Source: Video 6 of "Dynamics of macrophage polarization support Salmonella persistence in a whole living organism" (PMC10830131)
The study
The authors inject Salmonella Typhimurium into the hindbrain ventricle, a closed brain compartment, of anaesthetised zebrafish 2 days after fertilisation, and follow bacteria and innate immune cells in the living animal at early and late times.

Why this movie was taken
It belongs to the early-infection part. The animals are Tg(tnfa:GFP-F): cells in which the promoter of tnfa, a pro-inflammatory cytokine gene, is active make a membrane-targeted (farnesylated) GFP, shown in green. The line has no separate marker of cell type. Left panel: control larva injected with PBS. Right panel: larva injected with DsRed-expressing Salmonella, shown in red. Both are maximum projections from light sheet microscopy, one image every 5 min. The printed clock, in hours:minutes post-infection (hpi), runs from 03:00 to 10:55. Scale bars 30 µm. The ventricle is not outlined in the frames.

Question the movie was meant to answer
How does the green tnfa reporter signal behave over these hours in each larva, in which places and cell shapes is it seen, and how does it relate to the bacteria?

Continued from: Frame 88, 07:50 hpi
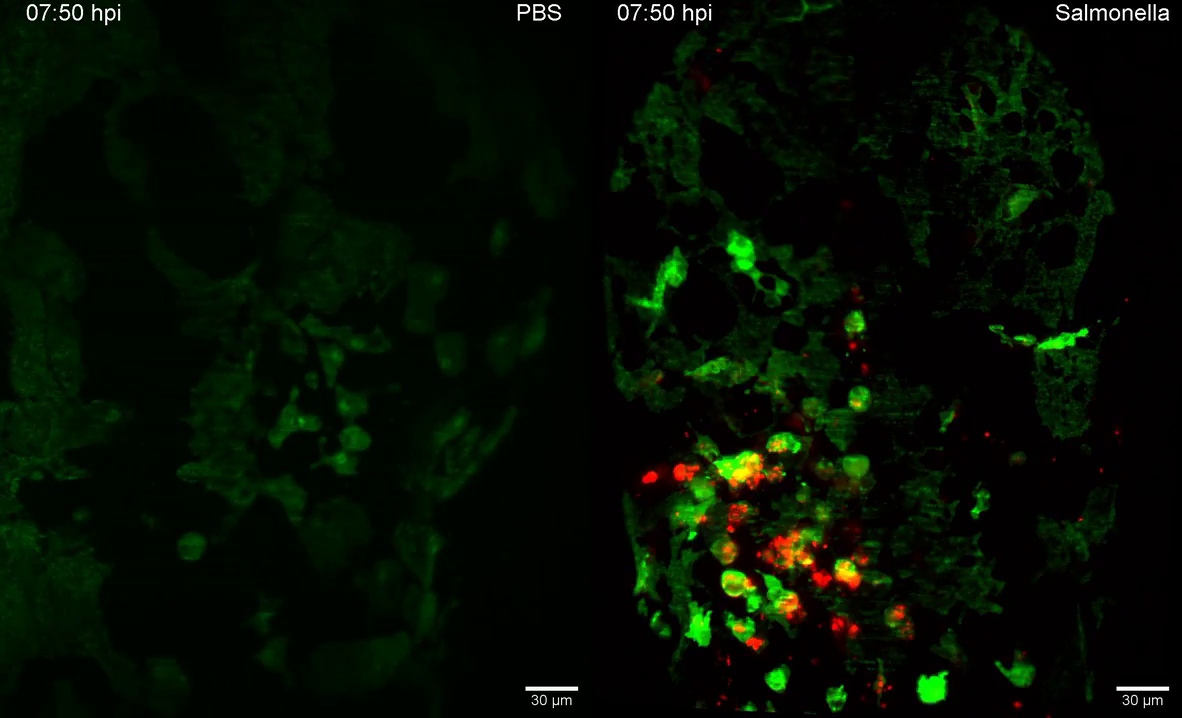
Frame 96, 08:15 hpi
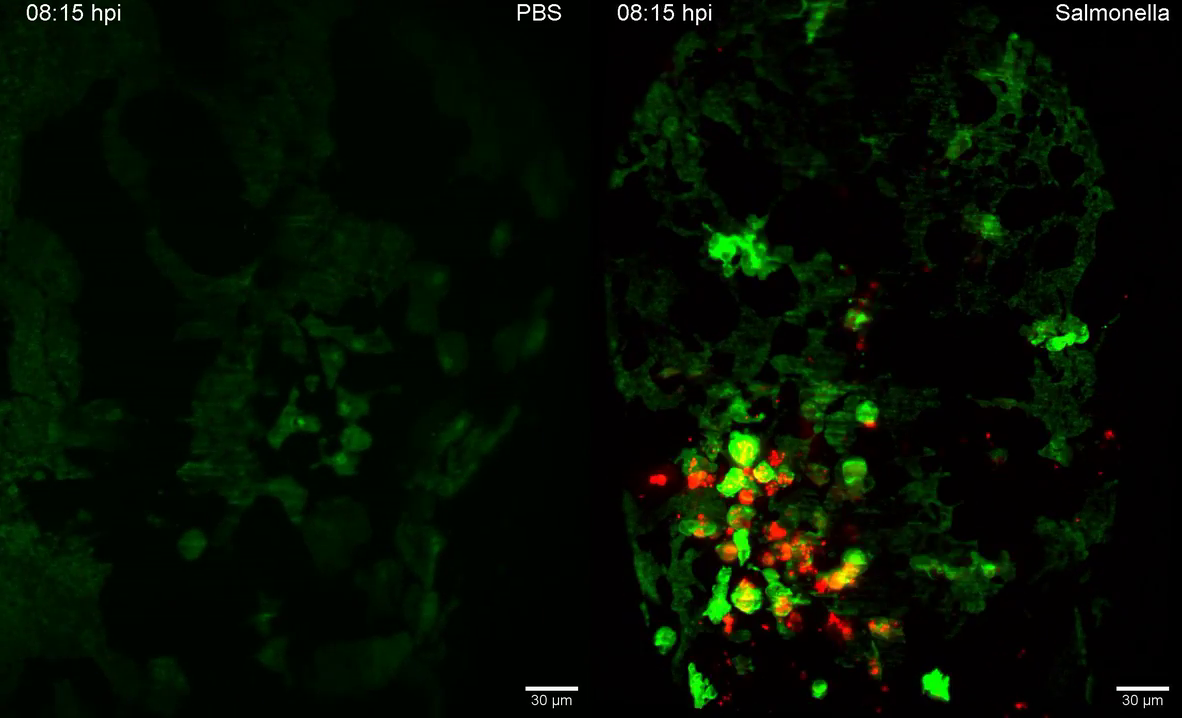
The tnfa-active cells are meeting, clustering and separating within minutes. Far from the bacteria, the two DsRed-poor cells at one lateral edge reach toward each other and touch by 08:00. From 08:05 they form a single ragged, bright body that has partly rounded up by 08:15, so patrolling has given way to contact. Adhesion, overlap or, less likely, fusion could explain this. At the opposite edge, a cell stretches into a long thread at 08:10, then contracts into a compact body within five minutes.

At the infected flank, a ragged cell joins the loaded group at 08:00. The group swells at 08:05, then resolves into separate rimmed cells around DsRed by 08:15, again favouring transient clustering. Across the dense group, a reporter-positive cell appears by 08:00 and settles against a loaded phagocyte, perhaps to take up bacteria or remnants.

The solitary loaded cell stays round and intact. Farther out, the isolated body that replaced its droplets becomes smaller and irregular amid shifting DsRed specks; it may be deteriorating, or still handling debris. The PBS larva is unchanged.

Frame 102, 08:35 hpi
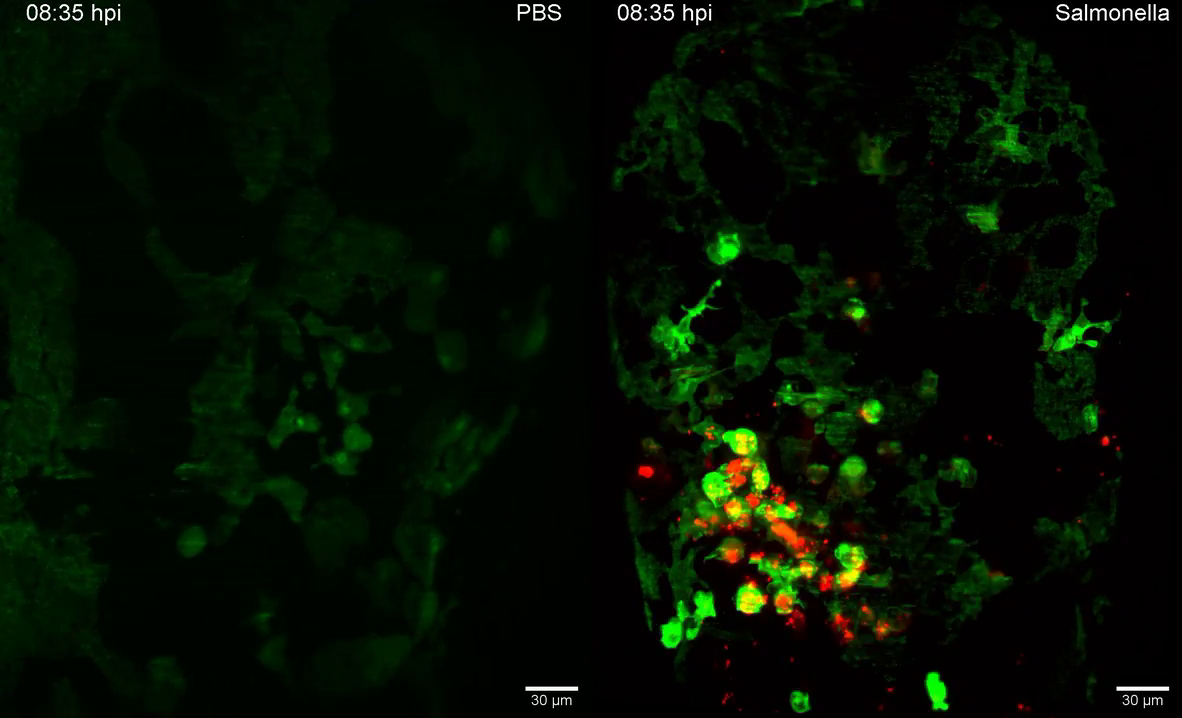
The two tnfa-active, DsRed-poor cells that met at a lateral edge have separated, so their contact was transient adhesion or overlap rather than fusion. At 08:20 one extends a long, foot-tipped process away from the shared body. By 08:25 two bodies are distinct, and by 08:35 one is rounded while the other has crawled toward the infected flank, trailing a branched process. At the opposite edge, a compact cell branches but stays in place, as if probing.

Among the bacteria, phagocytes are tightening their contact. At the infected flank, a curved cell stretches against its loaded neighbour at 08:25, and by 08:35 several reporter-positive cells surround a DsRed cluster. In the dense group, a small bright cell appears at 08:20 and reporter-positive membrane spreads among the clumps by 08:30, probably through local recruitment, although many clumps still lack clear rims.

The isolated loaded body farthest from the mass is compact again and keeps some DsRed, weakening my suggestion that it was deteriorating. The round, solitary loaded cell stays near the front of the group. The PBS larva is unchanged.

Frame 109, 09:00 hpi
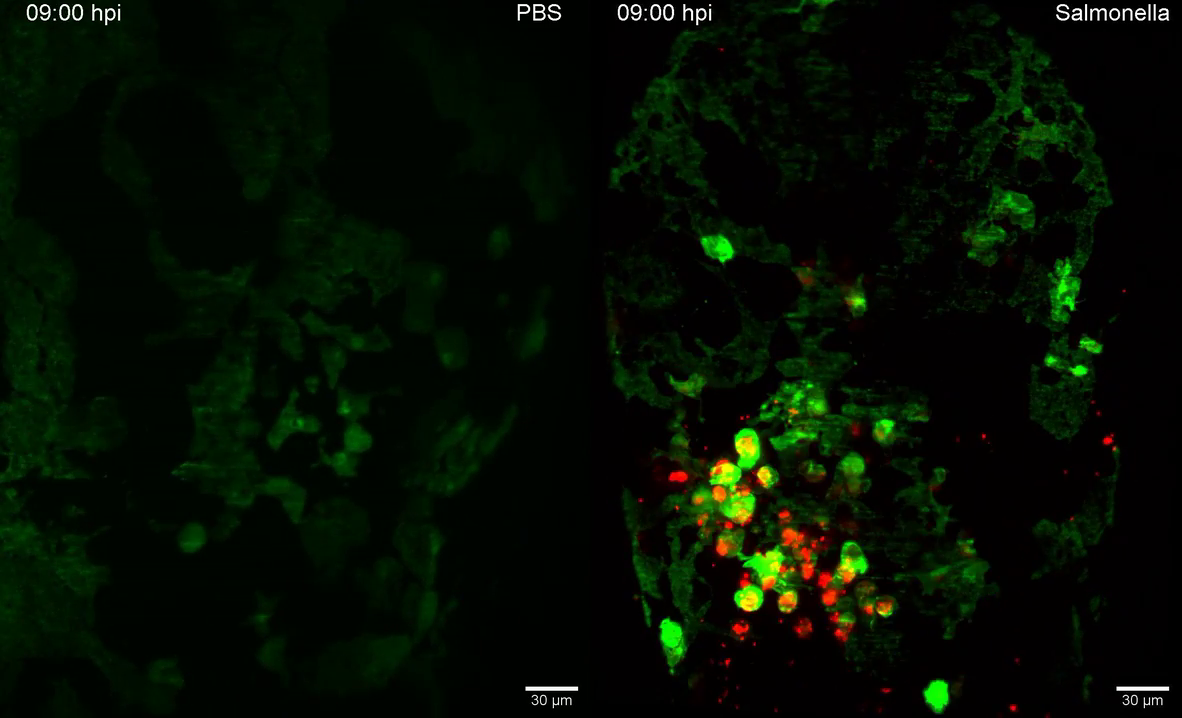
A tnfa-active cell with little DsRed probably moves from the lateral edge into the bacterial mass. It stretches toward the loaded phagocytes at 08:40, sends processes among them by 08:45, and by 09:00 may be the ragged bright body pressed against DsRed clumps. Crowding hides it in between; if it is one cell, some reporter gain there comes from cells arriving already activated. Uptake is not yet shown. The solitary loaded cell also begins to move again, shifting about 10 µm along the front of the group between 08:35 and 09:00 with its DsRed cargo.

Nearby, an elongated DsRed-rich body breaks into smaller clumps by 08:45, through separation of packed phagocytes, rupture of one, or sharing of its contents. At the infected flank, phagocytes resolve into more distinct, rimmed cells. Just beyond the group, a lacy reporter-positive patch with DsRed specks develops from 08:50, perhaps a spread macrophage handling debris or a fragmenting cell.

The branched cell I described as heading toward the infected flank instead reaches the lateral edge at 08:40 and has left view by 08:45, so patrolling need not lead to bacteria. The PBS larva is unchanged.

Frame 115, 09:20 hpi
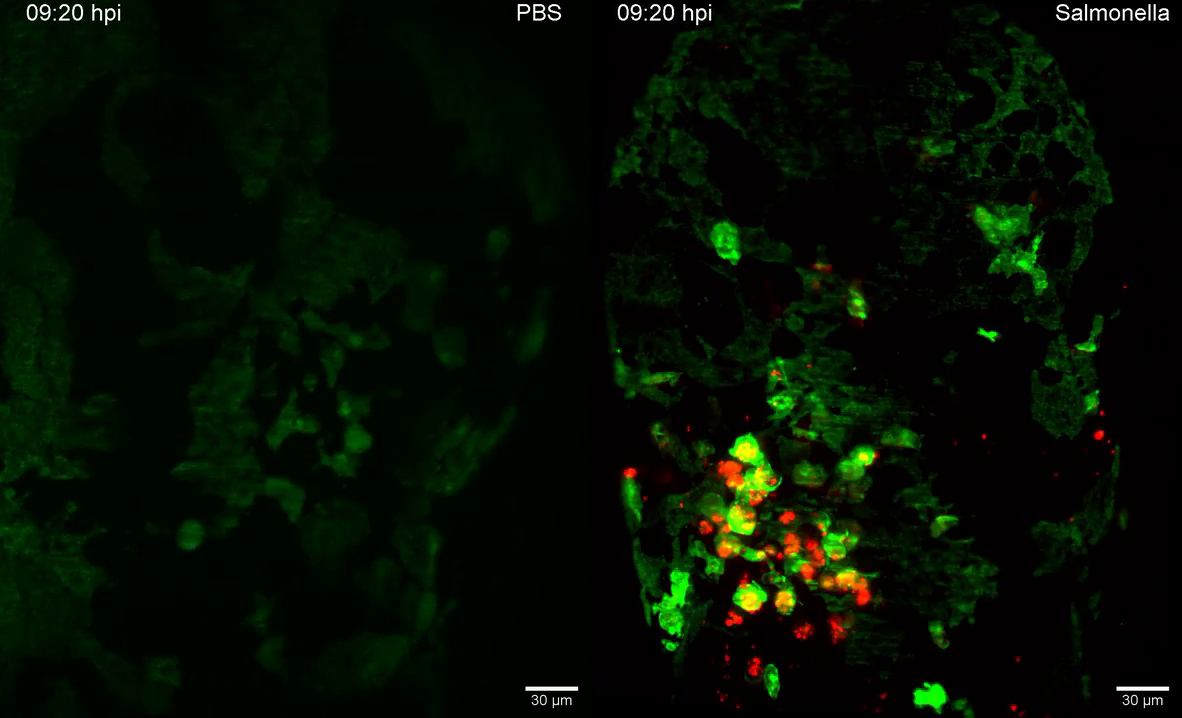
The solitary, DsRed-loaded phagocyte joins the bacterial group. It moves about 25 µm after 09:00 and by 09:15–09:20 sits as a bright cap against a dim, round reporter-positive body at the group's edge, so an engulfed load does not prevent regrouping. The ragged cell that had pressed against the dense group at 09:00 has probably rounded up: a compact, bright body partly overlapping DsRed persists at that spot from 09:05 to 09:15, although uptake remains unproven.

At the outer flank, a lacy cell at 09:05 precedes a bright, DsRed-poor cell at 09:10, which stretches toward the lateral edge and abuts another bright cell by 09:20; its origin is unclear. A hand-shaped cell appears at that lateral edge at 09:10 and has withdrawn by 09:20.

A rimless DsRed clump drifts steadily outward by about 25 µm, again suggesting carriage by a reporter-low phagocyte, which could spread bacteria. At the infected flank, loaded cells pack together, separate by 09:15 and touch again. The lacy patch gives way to a small, branched cell near DsRed specks, favouring a spread macrophage over fragmentation. The PBS larva is unchanged.

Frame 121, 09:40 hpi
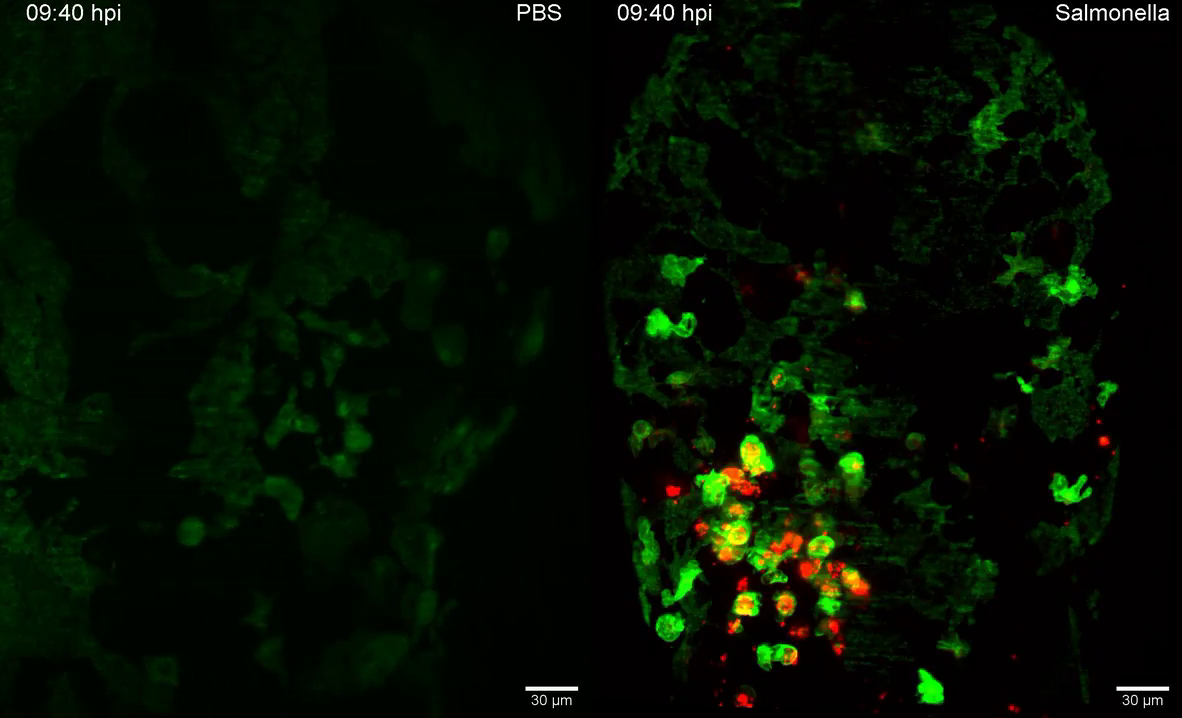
Tnfa-active, DsRed-poor cells keep entering from both lateral edges, while loaded phagocytes hold their places in the bacterial group. One entrant appears at 09:25, elongates along the edge by 09:35 and compacts into a lobed shape slightly inward by 09:40, travelling roughly 3 µm/min. Opposite, a cell glimpsed at the edge at 09:10 re-enters at 09:25, trails a long curved process at 09:30–09:35, then forms a loop as a second cell moves to within about 30 µm; mutual attraction is possible but untested. Abrupt appearance and crawling again favour migration over new GFP synthesis.

The pair touching at the outer flank separates by 09:35, one rounding and one elongating, so that contact was also transient. In the dense group, a clearly rimmed cell stretches around DsRed at 09:35 and rounds up by 09:40, consistent with internalised bacteria. The formerly solitary loaded cell stays against the dim round body, a much longer contact than most here.

The rimless DsRed clump I saw drifting outward reverses and returns about 25 µm, supporting carriage by a reporter-low phagocyte but weakening my suggestion of spread. The PBS larva is unchanged.

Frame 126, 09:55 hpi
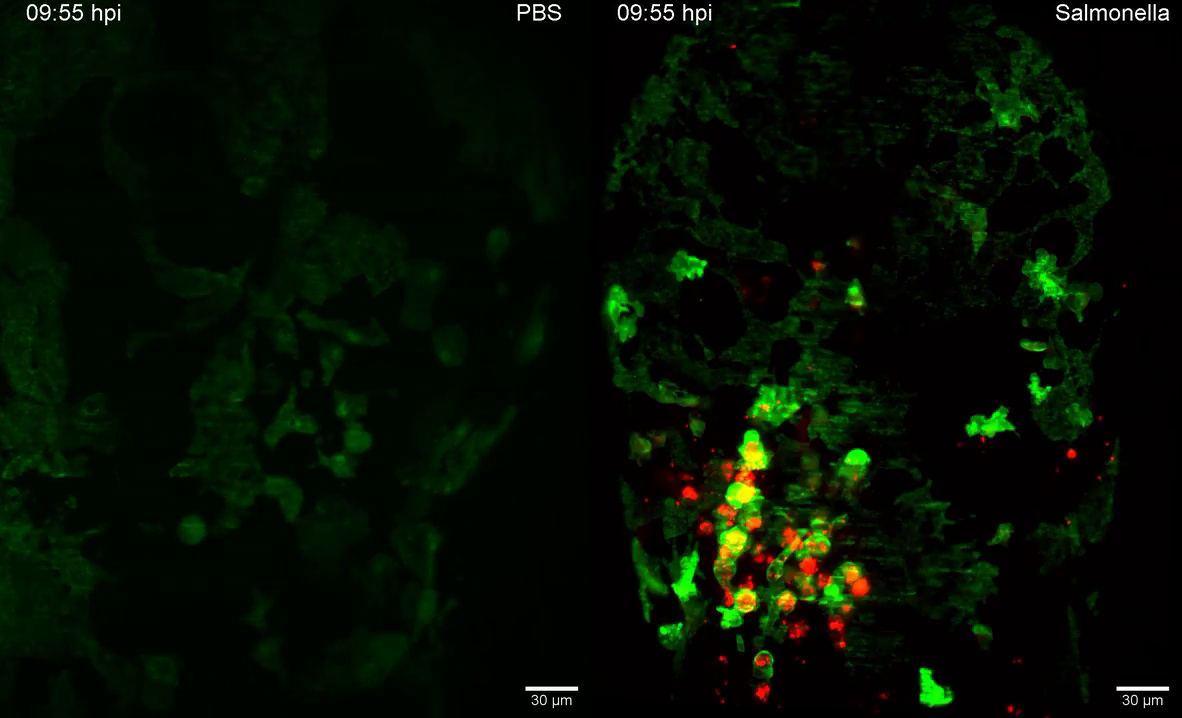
A tnfa-active phagocyte at the infected flank re-engages bacteria. A ragged cell with little DsRed lies beside rimless clumps at 09:40, stretches across them by 09:45, and by 09:50–09:55 a compact body there holds strongly overlapping GFP and DsRed. That order fits engulfment, but reporter-positive membrane already overlapped DsRed at this spot at 09:35. The cell may therefore have shifted off and back onto bacteria, or packed against a neighbour that already held them, so new uptake is only possible.

At the front of the bacterial mass, a small reporter-positive cell with DsRed specks gives way at 09:55 to a broad, ragged patch, probably a macrophage spreading or a new arrival.

Patrolling continues elsewhere. One DsRed-poor cell leaves a lateral edge and crawls about 60 µm inward in 15 min, near 4 µm/min, faster than most earlier tracks. Opposite, the looped cell unfolds into branches at 09:45 and retreats to the edge by 09:50, while its neighbour stays put, weakening my suggestion of mutual attraction.

The PBS larva is unchanged.

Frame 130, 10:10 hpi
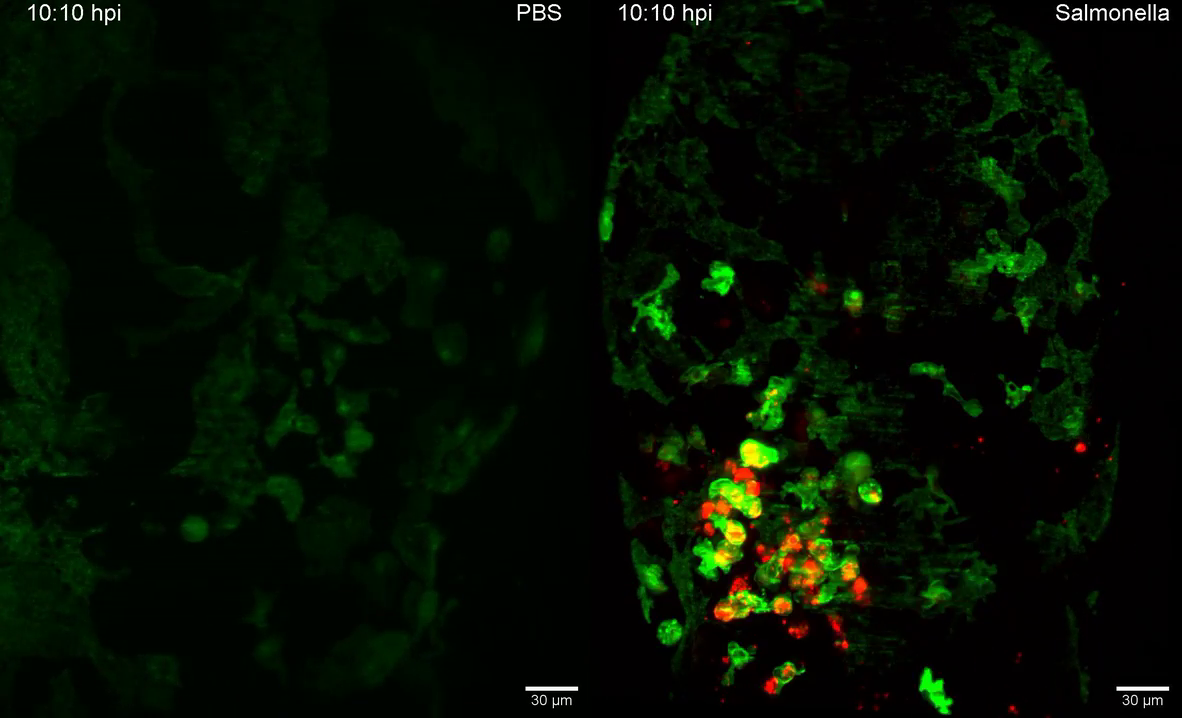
Tnfa-active phagocytes are closing in on the bacterial mass from its lateral side. A DsRed-poor cell there stretches toward the loaded group at 10:00, compacts against it by 10:05 and spreads over its edge by 10:10, so it was recruited with its reporter already on; uptake is not shown. A rimless DsRed clump at the outer flank also shifts about 10 µm inward by 10:00 to join the group.

Across the dense group, a bright cap separates from a dimmer, stationary round body by 10:00 and becomes a rimmed cell with small DsRed-overlapping spots by 10:05–10:10. This is probably the formerly solitary loaded cell, which had rested there since about 09:15. It carried DsRed when it arrived, so its spots need no new uptake, and a contact of some 45 min has ended without an obvious gain in bacteria.

The broad patch at the front narrows to a DsRed-speckled cell, favouring a spreading macrophage over a new arrival.

Elsewhere, the fast inward crawler stops advancing steadily, while two cells at the opposite edge move inward, one rounding and one branching, and another appears behind them. The PBS larva is unchanged.

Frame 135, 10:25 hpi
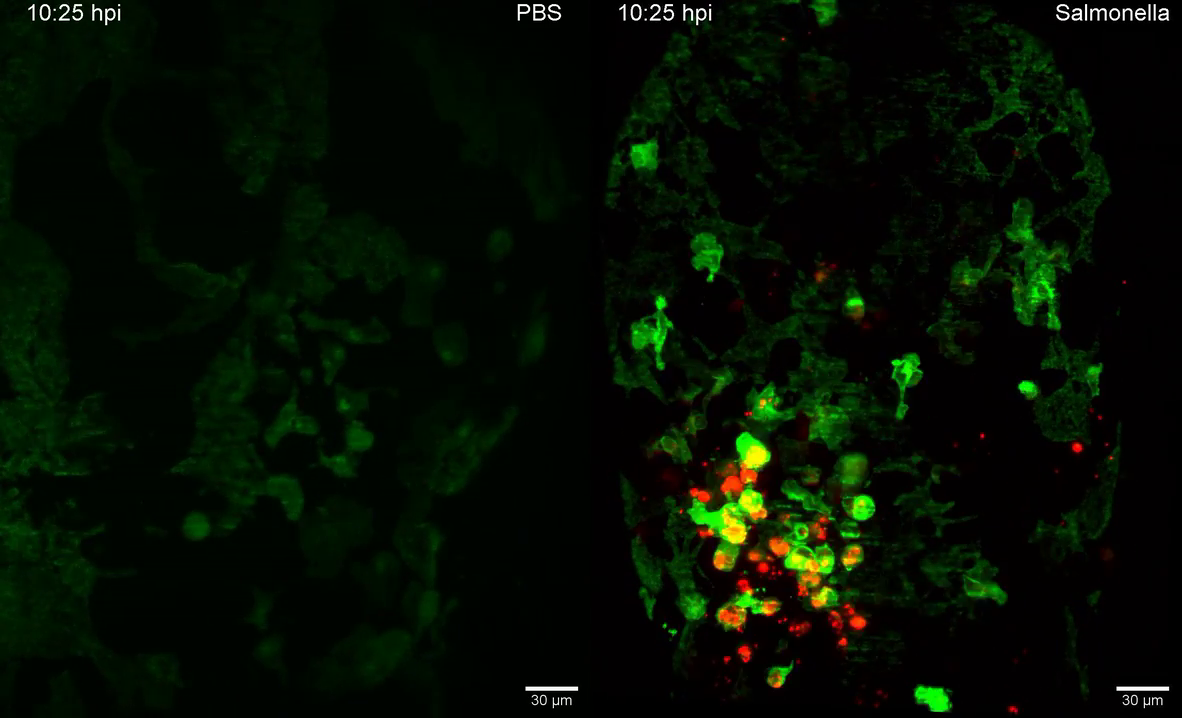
Tnfa-active phagocytes are tightening around the bacteria, and the dense group now has clearer reporter-positive rims. Streaked or spread membrane among the clumps at 10:15–10:20 gives way by 10:25 to several rounded, rimmed bodies, some enclosing DsRed. This is too fast for new GFP synthesis alone, so spread cells probably rounded up or rearranged around bacteria. The rimmed cell across the group moves about 8 µm closer, then stays there, and it keeps mixed GFP and DsRed signal.

At the infected flank, the recently recruited cell slides about 25 µm along the loaded group and presses into it by 10:25; it still shows little DsRed, so uptake remains unshown.

Away from the mass, one DsRed-poor patroller moves inward at about 3 µm/min, then partly reverses and grows a tail. A thin cell appears to touch the isolated loaded cell at 10:20 and has withdrawn by 10:25, without visible transfer of bacteria. Further reporter-positive cells gather at one lateral edge. The PBS larva is unchanged.

